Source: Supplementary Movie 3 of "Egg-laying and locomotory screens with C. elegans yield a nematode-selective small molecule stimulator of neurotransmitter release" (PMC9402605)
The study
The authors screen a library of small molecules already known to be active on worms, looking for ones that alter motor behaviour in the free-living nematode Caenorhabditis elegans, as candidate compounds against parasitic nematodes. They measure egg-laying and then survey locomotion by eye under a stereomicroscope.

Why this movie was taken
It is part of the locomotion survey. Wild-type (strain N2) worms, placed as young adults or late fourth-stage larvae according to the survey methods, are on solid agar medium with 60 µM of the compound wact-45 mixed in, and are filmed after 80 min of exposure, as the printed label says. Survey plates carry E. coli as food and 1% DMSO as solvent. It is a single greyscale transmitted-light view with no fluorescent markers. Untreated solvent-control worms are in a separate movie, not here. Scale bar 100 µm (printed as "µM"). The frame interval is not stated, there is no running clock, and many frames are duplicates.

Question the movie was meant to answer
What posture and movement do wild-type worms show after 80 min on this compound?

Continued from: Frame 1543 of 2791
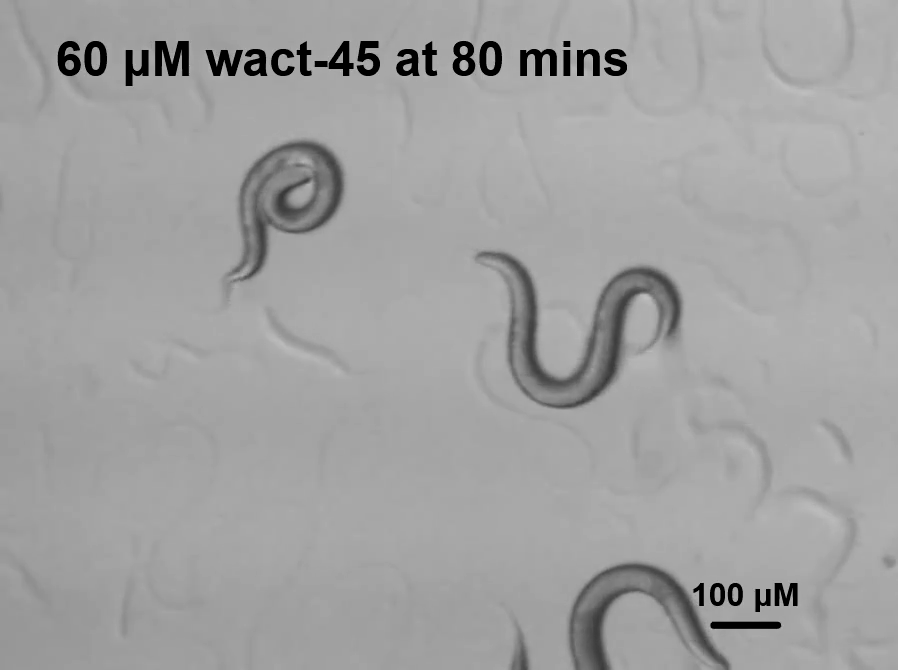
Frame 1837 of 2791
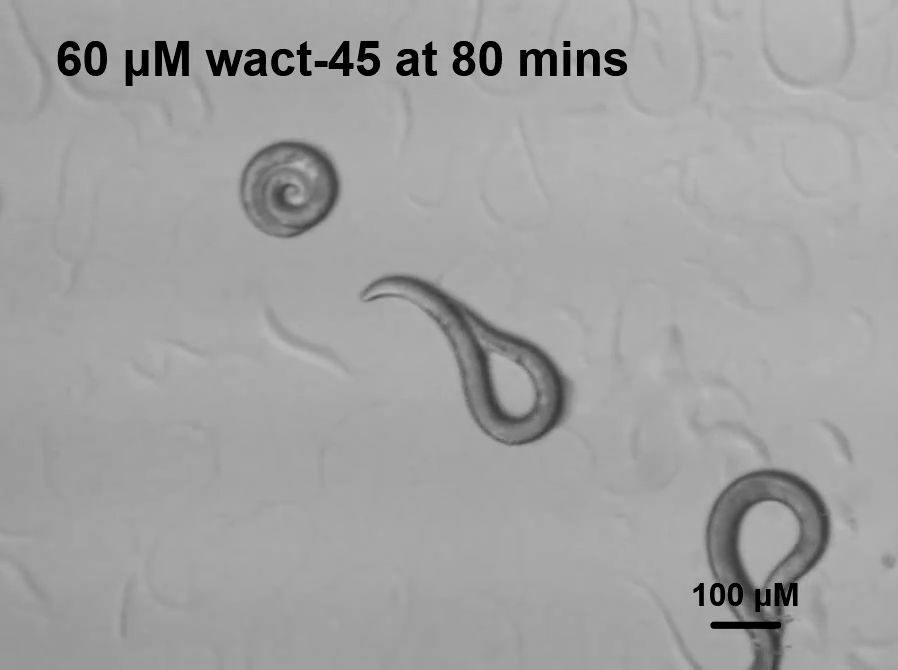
The middle worm's head circuit ends bends late on both sides in turn. It carries the outward bend of the last note to its own flank, passes its tail, switches sides, and immediately overbends the other way to the flank again. The head then slides past the tail and starts another opposite bend, still shallow. Opposite bends coexist as a figure eight while the tail is drawn through the older loop, so the rhythm and tailward wave survive, with too much curvature per cycle. This fits excess excitation or poor termination, without separating them.

The third worm makes a half-turn, switches, then curls its head to its flank. Its body is continuous between head and tail, confirming one animal.

The recoiled worm curls and then retracts its tail into a tight spiral, then holds still. Its head is now innermost, unlike in its first coil, so propulsion into an unended head bend probably built this one. Given its earlier escape, the stillness again need not mean paralysis.

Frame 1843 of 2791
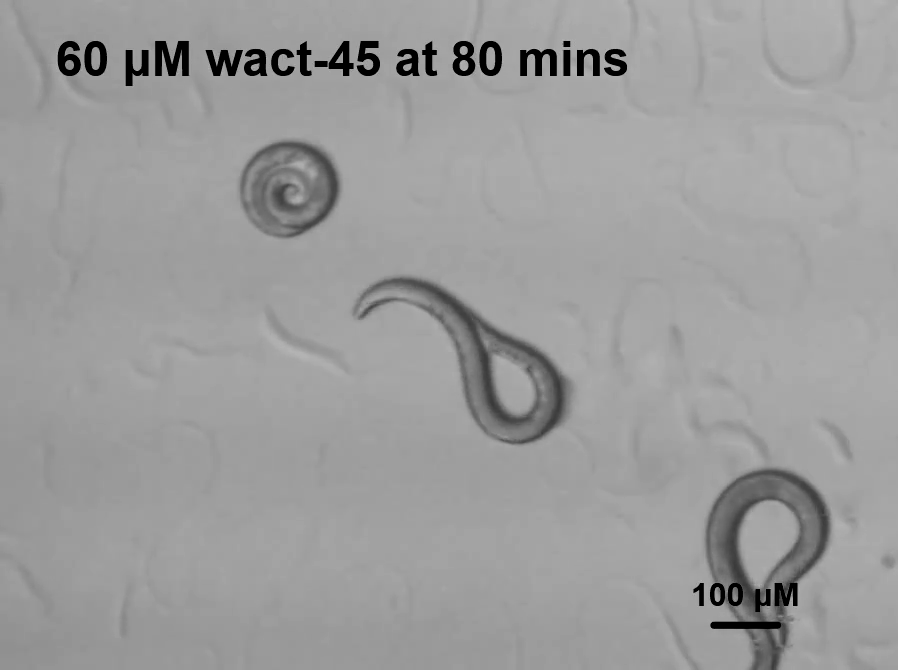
The middle worm's head muscles keep shortening on the newly engaged side, so the bend that was still shallow is deepening. Its tip advances slightly and curls further across its line of advance, bringing the bend to about a quarter-turn, in one continuous movement with no outward swing. The older, opposite loop hardly changes shape and only narrows slightly as the hind body slides through it. Curvature is therefore being added mainly at the head, where new bends start, while the rest of the body follows the path already laid down. The bend is still well short of a half-turn, so this interval shows prompt recruitment of the new side but cannot yet show whether the bend will end late.

The third worm's head seems to slip a little further along its flank, suggesting continued propulsion, though the scale label partly hides it. The recoiled worm stays wound, and such a short hold says nothing new about its muscles.

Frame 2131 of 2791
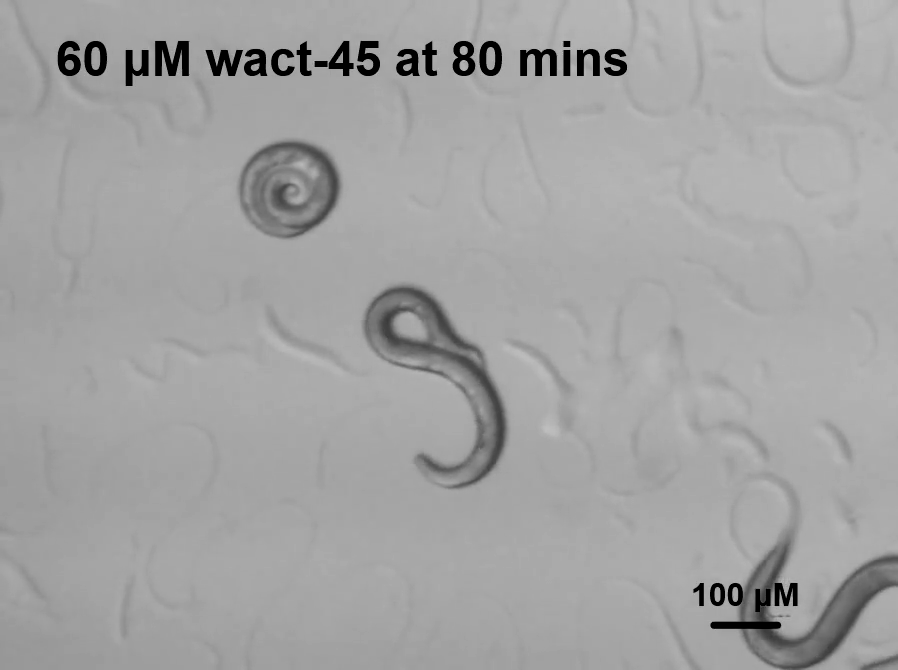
The middle worm's new head bend does end late, answering the previous note's open question: its head curls without pause until it meets its own flank. It slides along the flank, emerges beside the tail and only then switches sides, already hooking past a half-turn. Its tail leaves the old groove as the loop tightens behind it, so the wave still moves the body forward.

The third worm clears its loop the same way. Its head emerges past the crossing and bends oppositely, and the body follows as a more open S while the tail is pulled out along its groove. The same animal thus makes loops and shallower bends, suggesting unreliable termination, from excess excitation, weak inhibition or altered feedback, rather than fixed maximal contraction.

The spiralled worm briefly extends its outer tip, probably the tail, then tucks it back. Its hind muscles therefore probably relax or switch locally while the coil holds, which fits sustained bending better than paralysis.

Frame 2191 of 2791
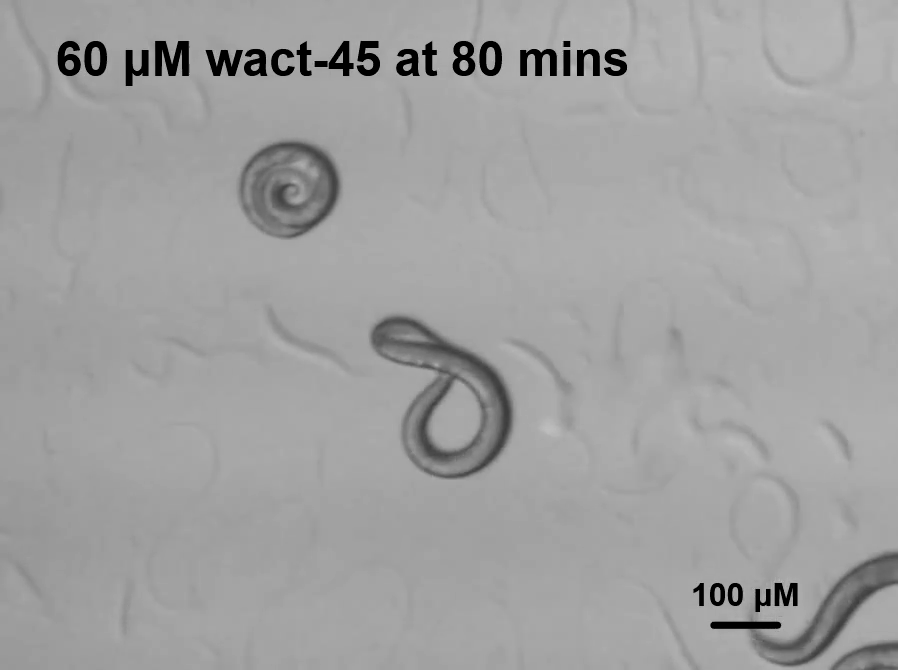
The middle worm again fails to end its new head bend before reaching its own body: muscle on the newly engaged side keeps shortening until the hook closes into a loop and the head meets its flank. The curling is steady, with no outward swing, and follows directly on the opposite overbend, so late termination recurs on alternating sides. The older loop meanwhile shrinks to a narrow fold as the hind body is drawn forward. Its outer end also shifts toward the flank, so this part slips sideways as well as following its track. Propulsion thus continues while two opposite bends coexist, again favouring excess excitation or poor termination over weak muscle.

The third worm draws its tail out of the old circular groove as it crawls mostly out of view. A growing stretch of body at the edge is probably its front returning from another deep, hidden arch.

The spiralled worm stays wound, without another tail extension.

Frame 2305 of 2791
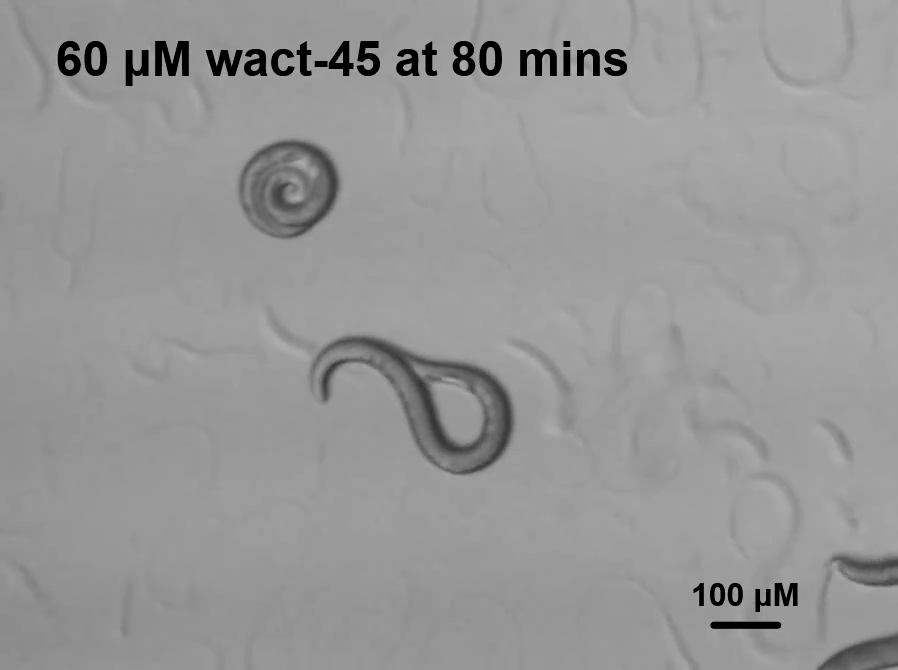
The middle worm ends its head bend and passes control to the opposite side's muscle, but only after its head has met and slid along its own flank, as in earlier cycles. The head tip emerges beside the old fold, pointing outward with little curvature, then quickly hooks the other way to nearly a half-turn. The fold meanwhile shrinks and opens as the tail is pulled through it to the crossing, so the narrow fold was a trailing bend being cleared rather than a lasting contraction. Tailward propagation thus still resolves overlap, while head bends recur on alternating sides with too much depth. Late termination remains the simplest reading, whether from excess excitation, weak cross-inhibition or altered feedback.

The third worm draws its tail along its groove almost out of view, then its tail tip swings slightly off that path, by local bending or slip. More of the neighbouring body enters, probably its returning front.

The spiralled worm holds its coil.

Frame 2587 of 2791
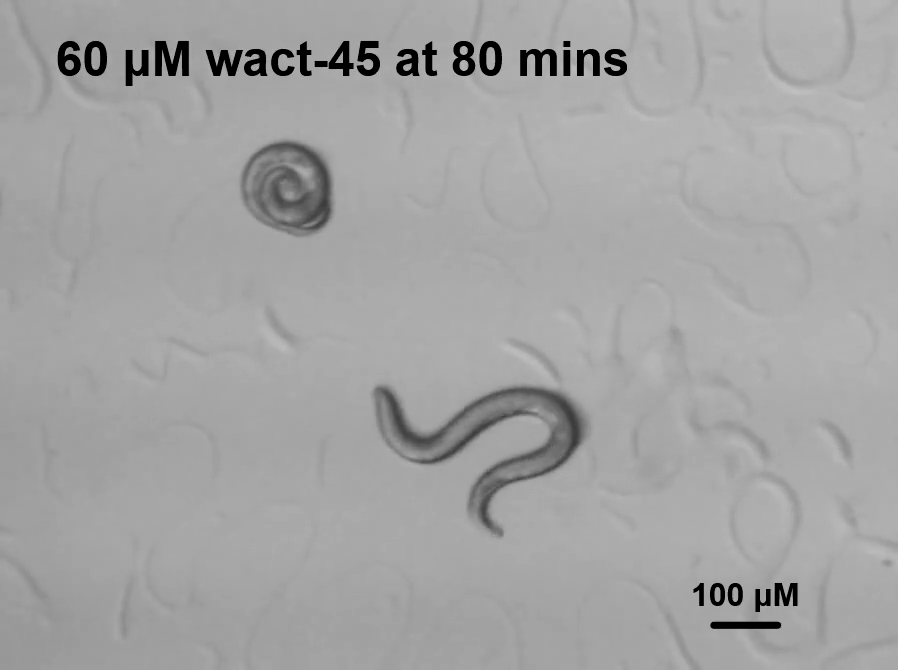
The middle worm switches from forward crawling to reversal, the first clear one here, so its backward motor programme works too. Its head curls once more to its flank and closes a loop, but instead of sliding past, the worm pauses and withdraws its head along its own path, opening the loop from behind. The tail now leads: it straightens outward, bends through about a half-turn, then hooks the opposite way. In other C. elegans work, AVA-type command interneurons and A-type motor neurons drive reversal with waves passing headward. Self-contact may have triggered it, but many earlier contacts did not.

Deep bends starting at the tail suggest that overbending is not confined to head motor circuits, as I had emphasised. Excess excitation or weak inhibition along the body would fit; the tail's natural flexibility may contribute.

The spiralled worm's outer tip, probably its tail, shifts as its coil tightens slightly. The third worm leaves view without showing a head, so its "returning front" stays unconfirmed.

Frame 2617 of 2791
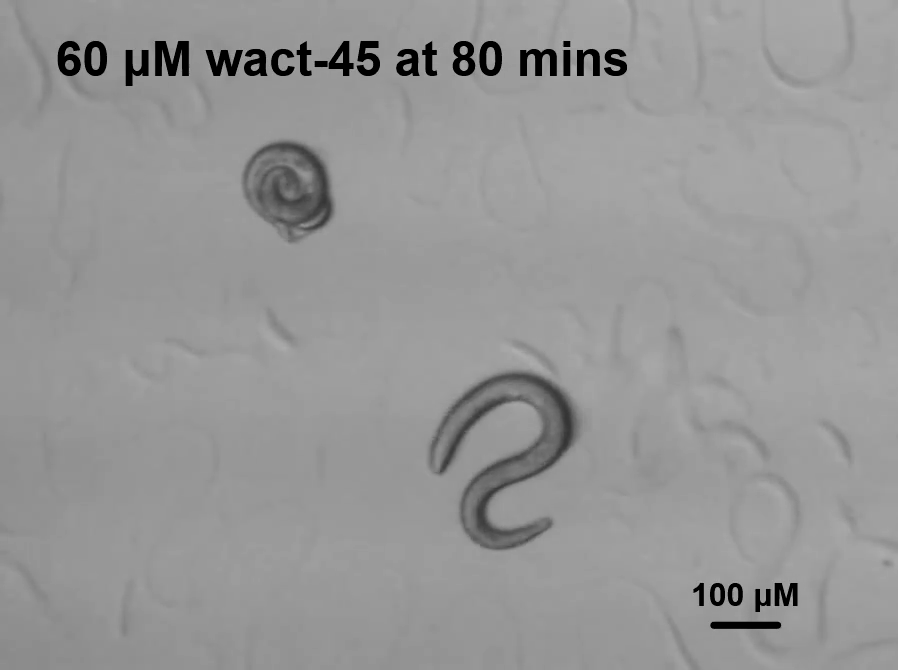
The middle worm keeps reversing, and its tail bend deepens from a slight hook to about a half-turn while its head is drawn in behind. The large mid-body arch stays nearly in place and the body slides through it, so propulsion is effective. The deepening bend at the leading tail again places overbending outside head circuits alone, in line with A-type motor neurons driving bends at this end, though the movie cannot identify them.

The head does not simply retrace its path. It first swings quickly sideways, losing its bend, then more slowly curls toward the same side as the arch. Head muscles thus probably switch sides actively during backing, though passive slip could contribute. In other C. elegans work, reversals often end in a deep head bend and turn, but no turn has followed yet.

In the spiralled worm, a thin pointed tip emerges gradually from the coil's edge, supporting its identity as the tail and continued local hind-muscle activity while the inner turns hold.

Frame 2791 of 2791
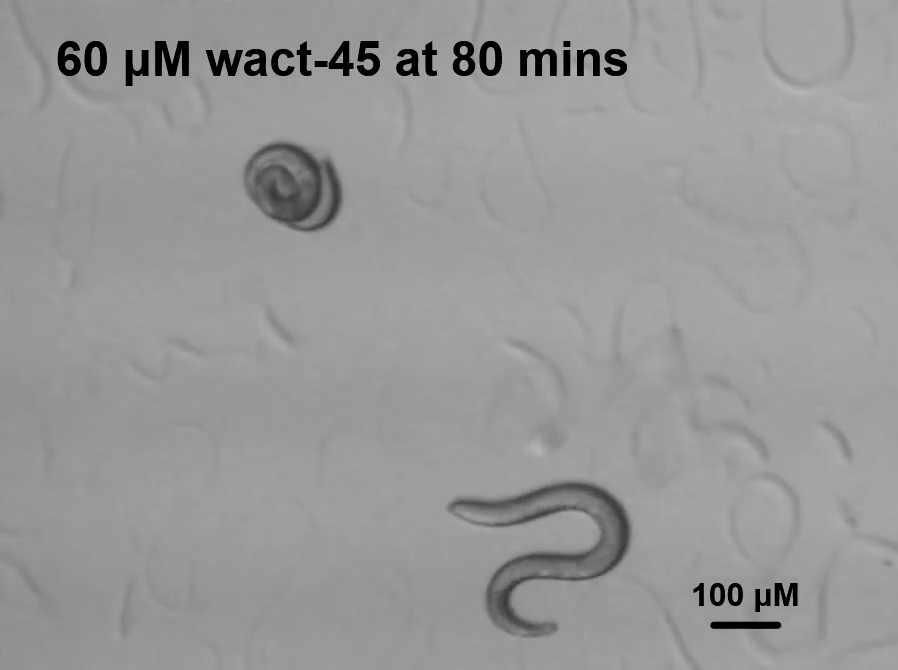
The middle worm sustains its backward programme, so its motor circuit can alternate sides repeatedly in reverse. The narrow tail swings out of its hook, bends the opposite way to about a half-turn, then straightens and hooks back to the first side, while each bend is left behind as an arch through which the body slides. These tail bends end without self-contact, unlike many forward head bends. Termination is therefore still possible at high curvature, perhaps more reliably in the backward circuit, though one reversal is little evidence.

The trailing head does not simply follow the body's path. Twice, as an arch reaches the front end, the head stays curled and then whips across within about ten frames, losing its bend, once toward each side. This repeats the swing at the start of backing, so head muscles probably switch sides during reversal, although elastic recoil of a released bend would look similar. No turn follows before the movie ends.

The spiralled worm extends and then withdraws its protruding tip as its outermost turn bows away into a loose crescent, so hind muscles probably relax locally while the inner coil holds.

Overall, these worms show deep, variable bending and coiling without paralysis. Excess excitation, weak inhibition and altered feedback remain possible, and so does too little acetylcholine, because C. elegans with a defective acetylcholine transporter also coil strongly (PMC8664489).

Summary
C. elegans crawls when motor neurons alternately excite dorsal and ventral body-wall muscle, while inhibition and stretch feedback help end each bend and pass it along the body. Here that alternation persists, but bends become deep and variable. No clock is available, so times are frame numbers.

From frames 1 to 1231, two worms crawl forward, often curling the head to their own flank before switching sides, while a third stays spiralled. By 1291 one crawler winds into a spiral through continued propulsion into an unended head bend. By 1537 it has escaped, and the original spiralled worm has uncoiled, switched sides and recoiled. From 1543 to 2305 the middle worm makes deep bends on both sides in turn, and the third makes loops and shallower bends before leaving view. From about 2440 the middle worm reverses, and it continues through 2791. The recoiled worm mostly holds its coil while its tail moves. Late or unreliable bend termination is the best reading. In one model, a stretch-feedback threshold switches muscle from one side to the other (PMC8560089), so a raised threshold would fit. The cause is unresolved: hyperactive cholinergic neurons deepen bends (PMC6150489), but a defective acetylcholine transporter gives strong coilers (PMC8664489). Losing GABA from the RME head neurons deepens head bends (PMC4854516), whereas body-wide GABA mutants are reported to crawl with reduced amplitude (PMC7986531), which fits less well.

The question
The movie answers the question clearly as description. After 80 min on wact-45, these worms overbend, loop onto themselves and coil, but they are not paralysed. Looping appears at frames 349, 835 and 2131, a crawler coils at 1291, and the spiralled worm's escape and recoiling by 1537 show that coiling can reverse. Forward propulsion persists for most of the movie, and reversal is possible from about 2440 to 2791. Severity varies between worms and cycles.

The paper's separate solvent-control movie supports a compound effect: worms there crawl in shallow waves, with the deepest bend per posture about 76° (middle half 69–83°) and no loops or coils in the frames examined. The same measure here is about 205° (196–222°), even with most looped postures left out. Few worms are seen in either movie, at one exposure time and without earlier footage. By the printed scale bars the treated worms are also shorter (about 0.65 against 0.92 mm), so stage may differ. The movie cannot give speed or bend frequency in real time, or identify the target.

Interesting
1. The spiralled worm left one coil and wound the other way (1291–1537), with its head outermost before and innermost after. Coiling may be a reversible state without fixed dorsal or ventral bias. The event is clear, the meaning moderately sure. Test: long tracking with calcium imaging of dorsal and ventral muscle.

2. The middle worm's reverse bends were as deep as its forward ones, a half-turn or more, but ended without self-contact, and its trailing head whipped from side to side (2587–2791). Overbending is therefore not confined to the forward or head circuit, and backward circuits may end bends more reliably, or the thin tail may simply behave differently. Low confidence, from one reversal. Test: evoke reversals optogenetically through AVA and measure curvature, with and without compound.

3. The recoiled worm's tail extended and retracted while its inner turns held (2131, 2617, 2791). Hind muscle may be controlled partly independently during coiling. Moderately sure of local movement, less of its cause, since passive slip could contribute. Test: image hind-muscle calcium, and compare acetylcholine- and GABA-signalling mutants on the compound.

